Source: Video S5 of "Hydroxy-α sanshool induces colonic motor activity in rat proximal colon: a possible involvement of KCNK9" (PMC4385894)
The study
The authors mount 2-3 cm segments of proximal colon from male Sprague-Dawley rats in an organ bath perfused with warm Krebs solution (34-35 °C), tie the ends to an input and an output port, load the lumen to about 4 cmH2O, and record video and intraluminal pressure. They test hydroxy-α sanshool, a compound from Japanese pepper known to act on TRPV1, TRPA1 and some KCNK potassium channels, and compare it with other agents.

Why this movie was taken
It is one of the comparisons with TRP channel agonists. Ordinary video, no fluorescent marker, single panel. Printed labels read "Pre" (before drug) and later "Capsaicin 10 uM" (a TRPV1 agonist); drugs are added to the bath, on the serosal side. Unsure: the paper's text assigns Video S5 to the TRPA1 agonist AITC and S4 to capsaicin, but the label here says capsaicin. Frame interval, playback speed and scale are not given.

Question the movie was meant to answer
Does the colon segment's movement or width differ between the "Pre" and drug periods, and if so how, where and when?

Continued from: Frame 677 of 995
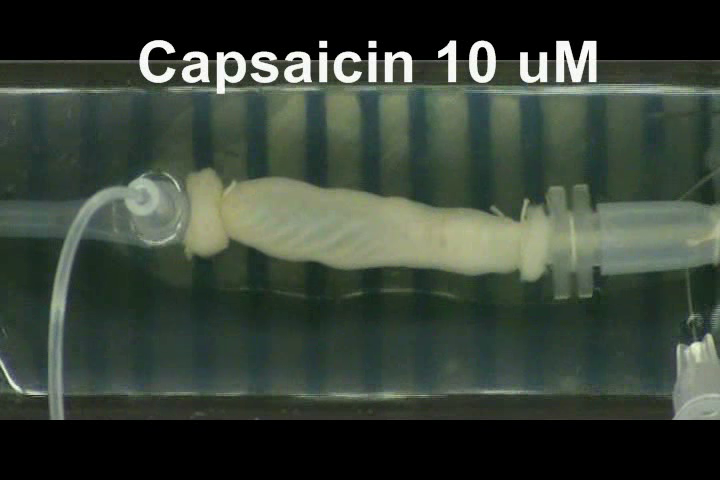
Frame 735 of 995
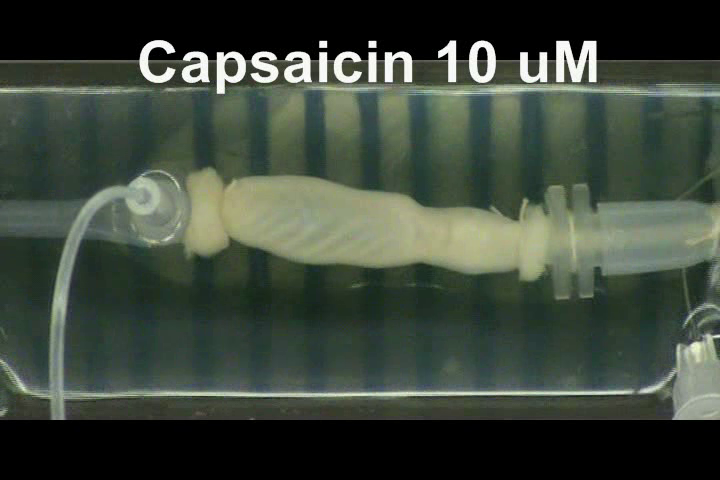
The segment keeps rippling without a large travelling wave. The far half of the filled chamber, which had just slimmed, widens again early in the interval with its folds returning and its shoulder re-formed. It softens once more, then sharpens by the end, with a shallow indentation separating the chamber from the more opaque terminal wall. This is one further turn of the roughly 40-frame rhythm, so the evened-out tube was a phase of it and not lasting mid-segment tone.

The regular spacing favours pacemaker-driven contraction of circular muscle over random shifts of fluid, although fluid moves with each ripple. Ripples were present before drug too, but shallower; with the large waves gone they now dominate. The terminal muscle keeps a rounded, partly open contour, and the segment as a whole continues to refill toward its pre-drug volume.

The tubing end remains plump without a neck, now about 485 frames after its last one formed. The muscle and its rhythm persist, so what is missing is the large, coordinated wave, whether through drug-related inhibition or ordinary irregularity.

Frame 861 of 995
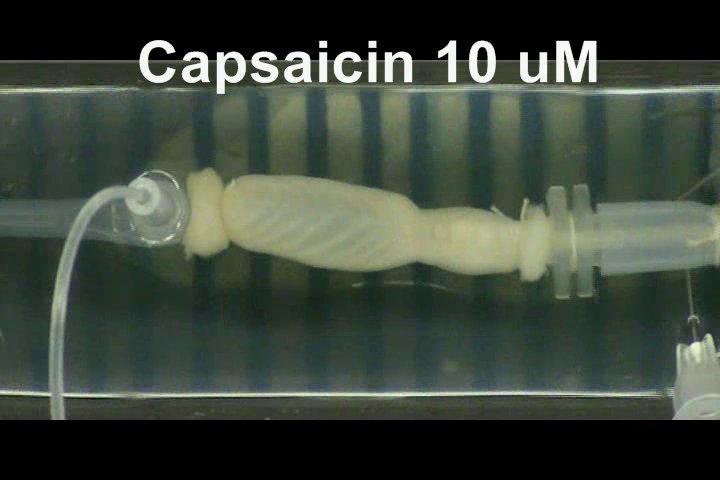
The ripples continue, and one of them grows into a small travelling contraction. Through most of the interval the chamber's far half slims and refills about every 40 frames, some three times in all, its folds fading and returning with each turn. Late on, the narrowing at the chamber's far part does not simply reverse: it deepens and creeps a short way toward the flanged connector, leaving a sharper waist with bold folds behind it. A ring of circular muscle is therefore contracting there, with neighbours being recruited ahead, while the wall on both sides stays rounded. It stays much shallower and shorter-ranged than the earlier waves.

The segment has by now regained about its pre-drug volume, so incomplete filling no longer explains the pause.

The tubing end remains plump without a neck, about 610 frames after its last formed, over twice the earlier interval of roughly 285. Large waves absent with ripples preserved fits a change in neural control, because in rat colon nerve block abolishes the long-distance waves while rhythmic proximal contractions remain [PMC3618275]. Without a time-matched control the cause stays open.

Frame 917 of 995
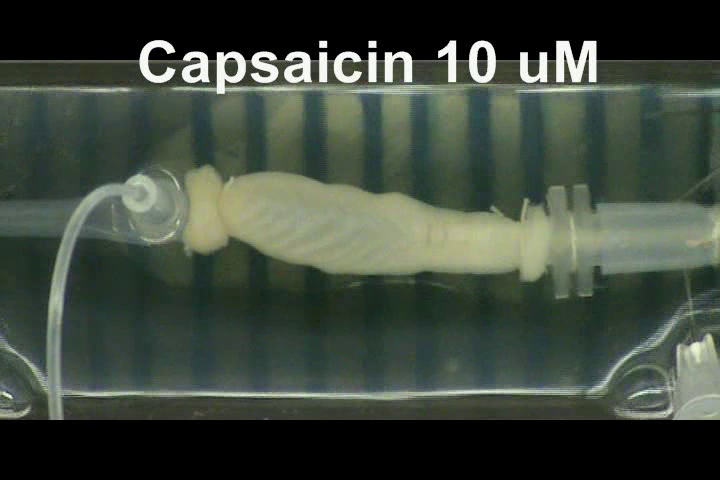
The local contraction near the flanged connector spreads a short way before fading, while the ripples go on elsewhere. The waist at the chamber's far shoulder extends into the previously rounded terminal wall, which narrows into a creased, opaque sleeve while the chamber keeps its bold folds. Neighbouring rings are recruited in turn there, as in a small version of the earlier waves, although outflow could also slim this end.

Later the waist widens and the shoulder flattens, and the chamber's far half becomes gently undulating with softer folds. Fluid probably passes into the yielding waist. The undulation belongs to the same recurring rhythm of about 40 frames, so it does not mean a lasting rise in tone.

Beside the tubing, the wall tapers slightly late on, by no more than it does in each ripple, and no distinct neck has formed about 665 frames after the last one. The taper that opened the second wave went clearly deeper. The prolonged pause still fits inhibition of the large wave without proving it.

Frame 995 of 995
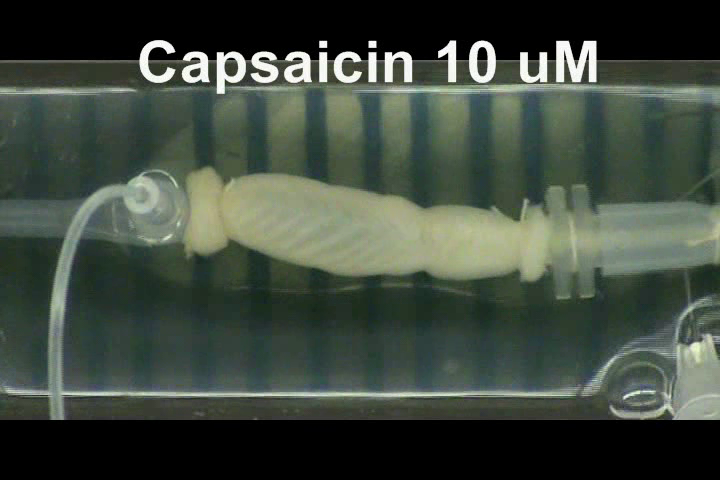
The segment ends still rippling, without another large wave. Early on, the narrowing near the flanged connector shortens and shifts toward it as filled wall extends up to it, so that local contraction moves a short way while rings behind it relax. That end then widens. Late in the interval, a ring at the chamber's far shoulder tightens into a notch, and the terminal wall beyond swells into a rounded bulb, probably with fluid from the chamber.

The tubing end stays plump and only ripples, so its slight taper did not herald a wave. About 745 frames have passed since its last neck formed, against roughly 285 between matching stages of the first two.

Overall, under the drug label the wave already starting ran faster and tighter than its predecessor and emptied the segment, then none followed. The segment refilled while shallow ripples continued, ending about 5% wider on average than before drug. A brief excitation followed by inhibition of large waves fits, perhaps through tachykinins first and then CGRP or nitric oxide, but one baseline interval and no time control leave the cause unproven.

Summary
Circular muscle in this isolated colon contracts ring by ring, with Cajal-cell pacemaking and enteric reflexes the likely coordinators; stretched, relaxed wall holds the displaced fluid. Before drug, a contraction already present by the tubing at frame 1 travelled toward the flanged connector. The muscle behind it relaxed and refilled, and the segment's total volume (treated as a round tube) hardly changed, so fluid was shifted more than expelled. From about frame 210 the tubing end began to narrow again, before the pipette (frame 239) and the drug label (about frame 245).

That second wave formed a neck by about frame 250 and hesitated near frames 320-360. It then crossed the segment about twice as fast as the first (front over the same stretch in about 85 frames against 165) and squeezed about a tenth narrower. It reached the connector around frame 460, leaving the segment about a quarter emptier. The terminal sleeve then slowly loosened and the segment refilled, regaining its pre-drug volume near frame 860. No third large wave started by frame 995. Shallow ripples, about every 40 frames, ran along the wall throughout this period, with one short local contraction near the connector (frames 840-960). Times are frame numbers because the interval is unknown.

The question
Yes, movement differs, in two phases. First, from about frame 360, a wave that had begun before drug ran faster and tighter than the baseline wave and, unlike it, emptied the segment. Second, no new large wave started through frame 995, about 745 frames after the last neck formed, against roughly 285 between matching stages of the first two (compare frames 11 and 295). Ripples continued. Mean width fell about 13% by frame 460, then recovered and ended about 5% above the pre-drug mean, so there was a transient fall but no sustained constriction.

The label is probably right, since another movie of the study carries the AITC label. Brief excitation followed by suppressed large waves fits, but this movie has one baseline cycle and no time control. The study's control movie, a different segment, starts six waves at steady spacing. However, in the AITC movie's own pre-drug period a wave empties the segment and no large wave follows for over 200 frames, so emptying followed by a pause can occur without drug. The cause stays open.

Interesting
First, large waves stopped while ripples persisted (frames 460-995). In rat colon, tetrodotoxin or lidocaine abolishes long-distance contractions while rhythmic proximal contractions remain [PMC3618275], so the large wave probably needs enteric nerves and the ripples do not. The study's lidocaine movie also keeps its ripples, but that segment becomes about a fifth narrower, as expected when tonic nerve inhibition of the muscle is lost [PMC6416298]. Here the segment widens, which suggests inhibition was kept or increased. Confidence is good for the pattern, low for the mechanism. Vehicle controls, a nitric oxide synthase inhibitor and a CGRP-receptor antagonist could test it.

Second, the pause outlasted refilling. The segment was back to its pre-drug volume by frame 860 yet no wave started by 995, so filling alone is not sufficient. Confidence is moderate; controlled distension before and after drug would test this.

Third, the ripples had no single direction. They ran from the tubing end toward mid-segment and also both ways from a site nearer the connector, as if from more than one pacemaker region. Such shallow, bidirectional ripples would mix more than propel. Confidence is moderate; diameter maps before and after blocking the pacemaker's chloride channel, Ano1, would help.

